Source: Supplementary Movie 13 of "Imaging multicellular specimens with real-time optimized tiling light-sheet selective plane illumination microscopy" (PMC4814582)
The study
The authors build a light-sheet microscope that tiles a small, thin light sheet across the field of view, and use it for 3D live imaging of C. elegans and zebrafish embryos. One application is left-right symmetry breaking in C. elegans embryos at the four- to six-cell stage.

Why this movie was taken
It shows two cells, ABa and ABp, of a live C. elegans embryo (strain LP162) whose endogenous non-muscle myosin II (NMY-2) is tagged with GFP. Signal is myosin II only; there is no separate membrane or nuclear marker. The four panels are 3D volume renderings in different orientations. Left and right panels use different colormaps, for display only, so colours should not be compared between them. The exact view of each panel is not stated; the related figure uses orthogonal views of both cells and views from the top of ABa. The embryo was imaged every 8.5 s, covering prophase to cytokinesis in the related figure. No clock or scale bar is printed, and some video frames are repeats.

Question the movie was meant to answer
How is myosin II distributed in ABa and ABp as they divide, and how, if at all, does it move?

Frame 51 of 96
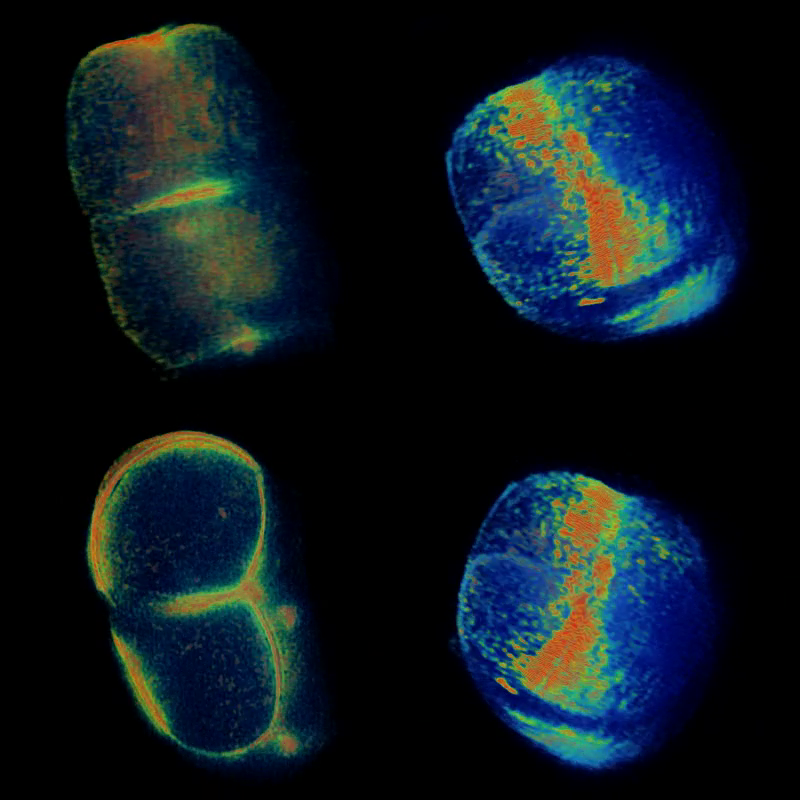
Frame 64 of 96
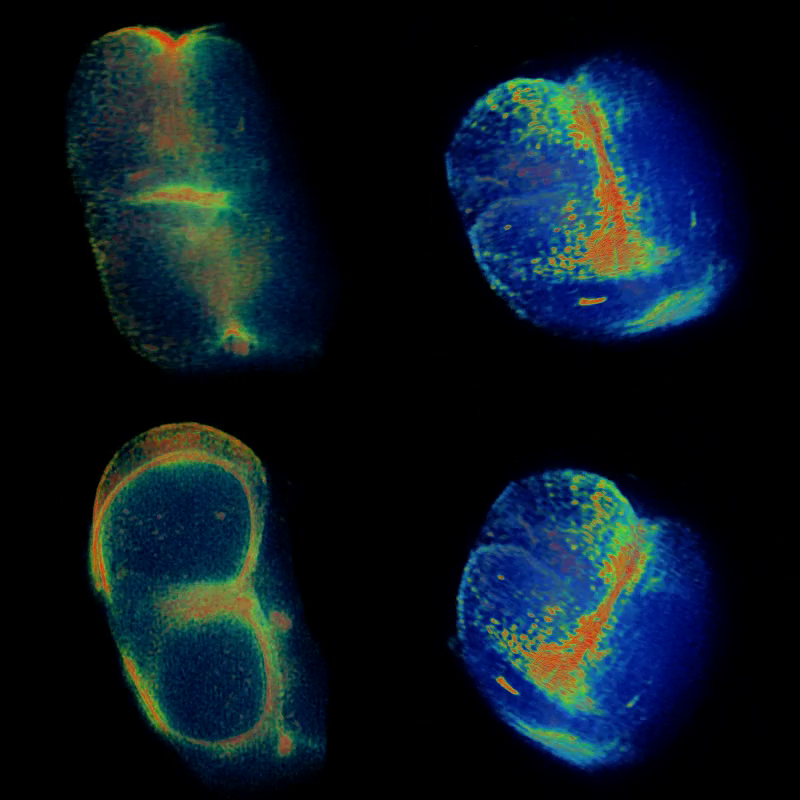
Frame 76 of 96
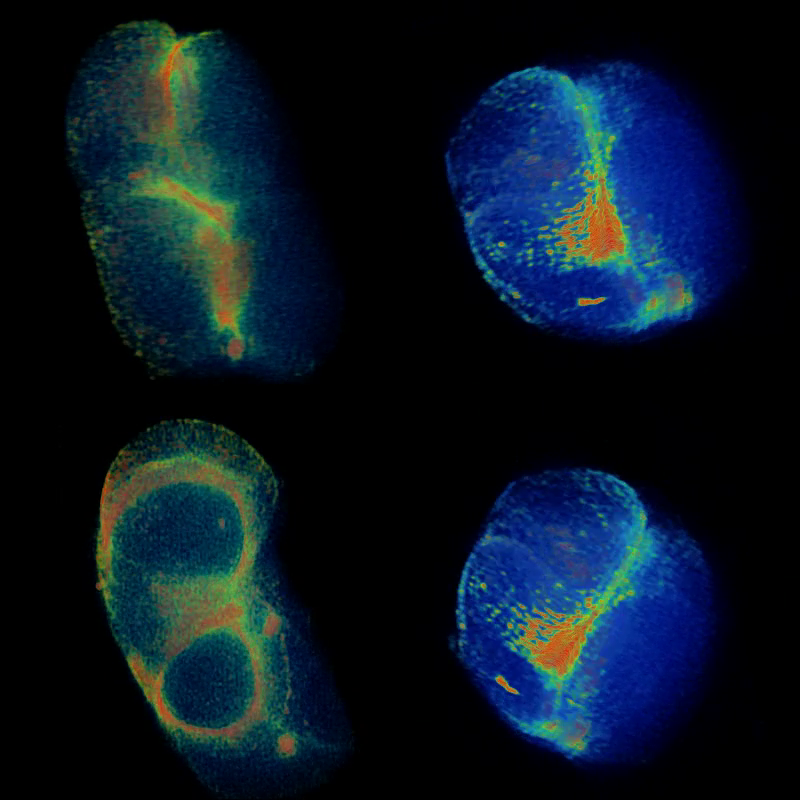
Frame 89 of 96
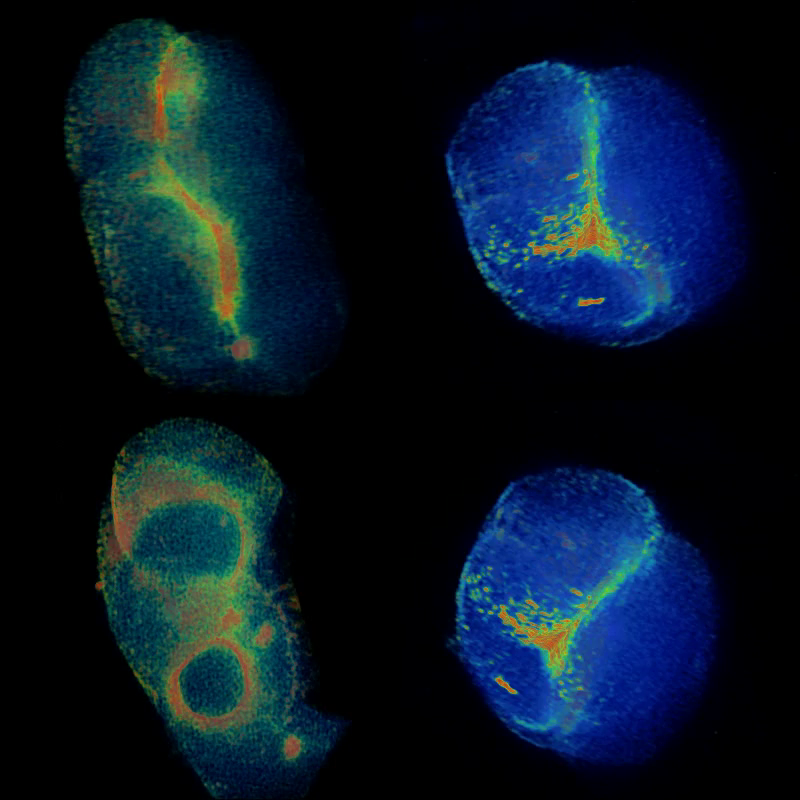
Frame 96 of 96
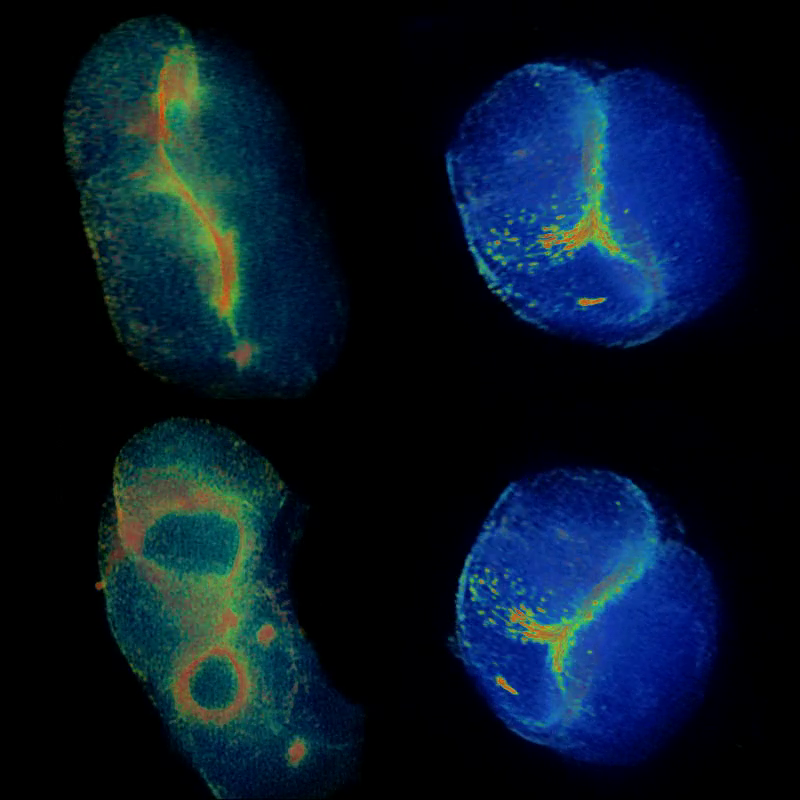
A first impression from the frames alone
A thin, beaded, wavy NMY-2 line appears outside the second cell's ring and persists. Seen: from about frames 68-74 a jagged line of small NMY-2 beads runs along the flank the ring has left, roughly between the outer compact body and the body at the far end. It stays to the last frame while the ring keeps moving away. My notes do not explain it. Inference: it could be a cell-cell contact edge (probably with EMS) left behind by the furrow, slack cortex buckling as the ring pulls inward, or a myosin-lined strand joining two old midbody remnants.

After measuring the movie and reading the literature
Myosin-beaded cell border left behind by the ring
In one early worm embryo, as a cell pinches in two, a beaded line of myosin stays beside its closing ring, and it is most likely the ragged border with the neighbouring cell below, though this was not tested with a membrane marker.

Not tested, because this embryo has no membrane or junction channel: which cell surface the line lies on. Everything about its identity is inference from one myosin embryo.

As ABp divides, its ring closes away from EMS and a beaded myosin line stays outside it. The line is real: no peak in 2 of 2 volumes before it separates, a clear one in 9 of 9 distinct volumes from frame 70 to 96. Bright pixels lie on it in 68-91% of rows against 0-14% just outside. A harder control, the haze between line and ring, scores 32-73%; the line beats it in 6 of 6 volumes, narrowly in two. The ring moves 22 px inward while the line moves 8-10 px outward.

The line is not the crop edge, which is 27-67 px away and jumps. Nor does it tie the two compact bodies together: the upper one ends about 29 px inside it.

In uncropped Movie 8, the same embryo, the ABp-EMS border is one bright line until about frame 200, then splits. The ring withdraws and a beaded line drifts ventrally between ABp and EMS, found in 5 of 5 columns at frames 220 and 232. Foci dot this border before division. In one membrane-labelled embryo the EMS-ABp margin is toothed before and during the division. I read the line as that contact margin, about 75%.

Against this, Movie 8 tracking is ambiguous in some columns, Fig. 2c shows no obvious beaded border at tp113, Suppl. Fig. 17d shows this margin only finely toothed, and the two movies were matched by timing, not registered. Slack cortex or retraction fibres, about 18%, are not excluded. The free flank of the same ring also shows weak outer peaks, so part of the finding is simply that a cell has an outline.

Fig. 2i shows the line without marking it; the passages found do not mention it. The nearest paper opened, PMC6983721, describes one-sided AB furrowing onto EMS and midbody engulfment. What is left is a myosin-dotted border beside the ring: an ordinary cell border seen unusually well, of low interest.

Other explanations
(a) Slack ABp cortex or retraction fibres as the ring pulls in, about 18%: the haze and faint beads between line and ring and membrane teeth are compatible, and it could coexist with the border. Against: a border line with teeth or foci exists before ingression and the line drifts away from the ring. Not excluded. (b) Strand between midbody remnants, about 3%: the upper body leaves the line by about 29 px while the line persists. (c) Crop or segmentation edge, about 2%: edge is 27-67 px outside and jumps; line also in the uncropped movie. (d) Noise or repeated frames, about 2%: 9 of 9 distinct volumes. The reader's refuter 'ordinary daughter outline overlapped in projection' is close to the preferred answer: an ordinary cell border, beaded.

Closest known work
Nearest: PMC6983721 (opened, passages): the AB furrow ingresses one-sidedly until it meets EMS, EMS engulfs the AB midbody remnant, NMY-2 stays on the remnant. Same protein, stage and contact; the passages read do not describe a myosin-lined margin beside the ring, which is what is left as new. PMC6776615 (opened): after ABp cytokinesis NMY-2 flows from ABpl contacts, release needs GSK-3; same cell, slightly later, flow rather than border. PMC8484649 (opened): HMR-1 across the EMS-ABp(l) contact and an ABpl lamellipodium; same contact, cadherin, EMS division. PMC12236823 (opened): NMY-2 at cell contacts of 4-cell embryos; contact averages, actomyosin depleted at contacts. PMC7394549 (opened): chiral NMY-2 flows in ABa/ABp; not the border. Sugioka and Bowerman 2018 not found by search, so not read.

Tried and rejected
Crop boundary, strand joining the bodies, and noise rejected. My first row test was too generous: its rows included the upper body and its only control was in the dim region outside; replaced by a check. The first body tracker jumped to the ring; replaced in a check. The free left flank of the same ring also shows weak outer peaks in 4 of 5 volumes (prominence 5-13 there, against 19-25 for the line), by position probably the cell outline, so a weak outer peak alone is not special. No 3D registration of Movies 8 and 13 was possible.

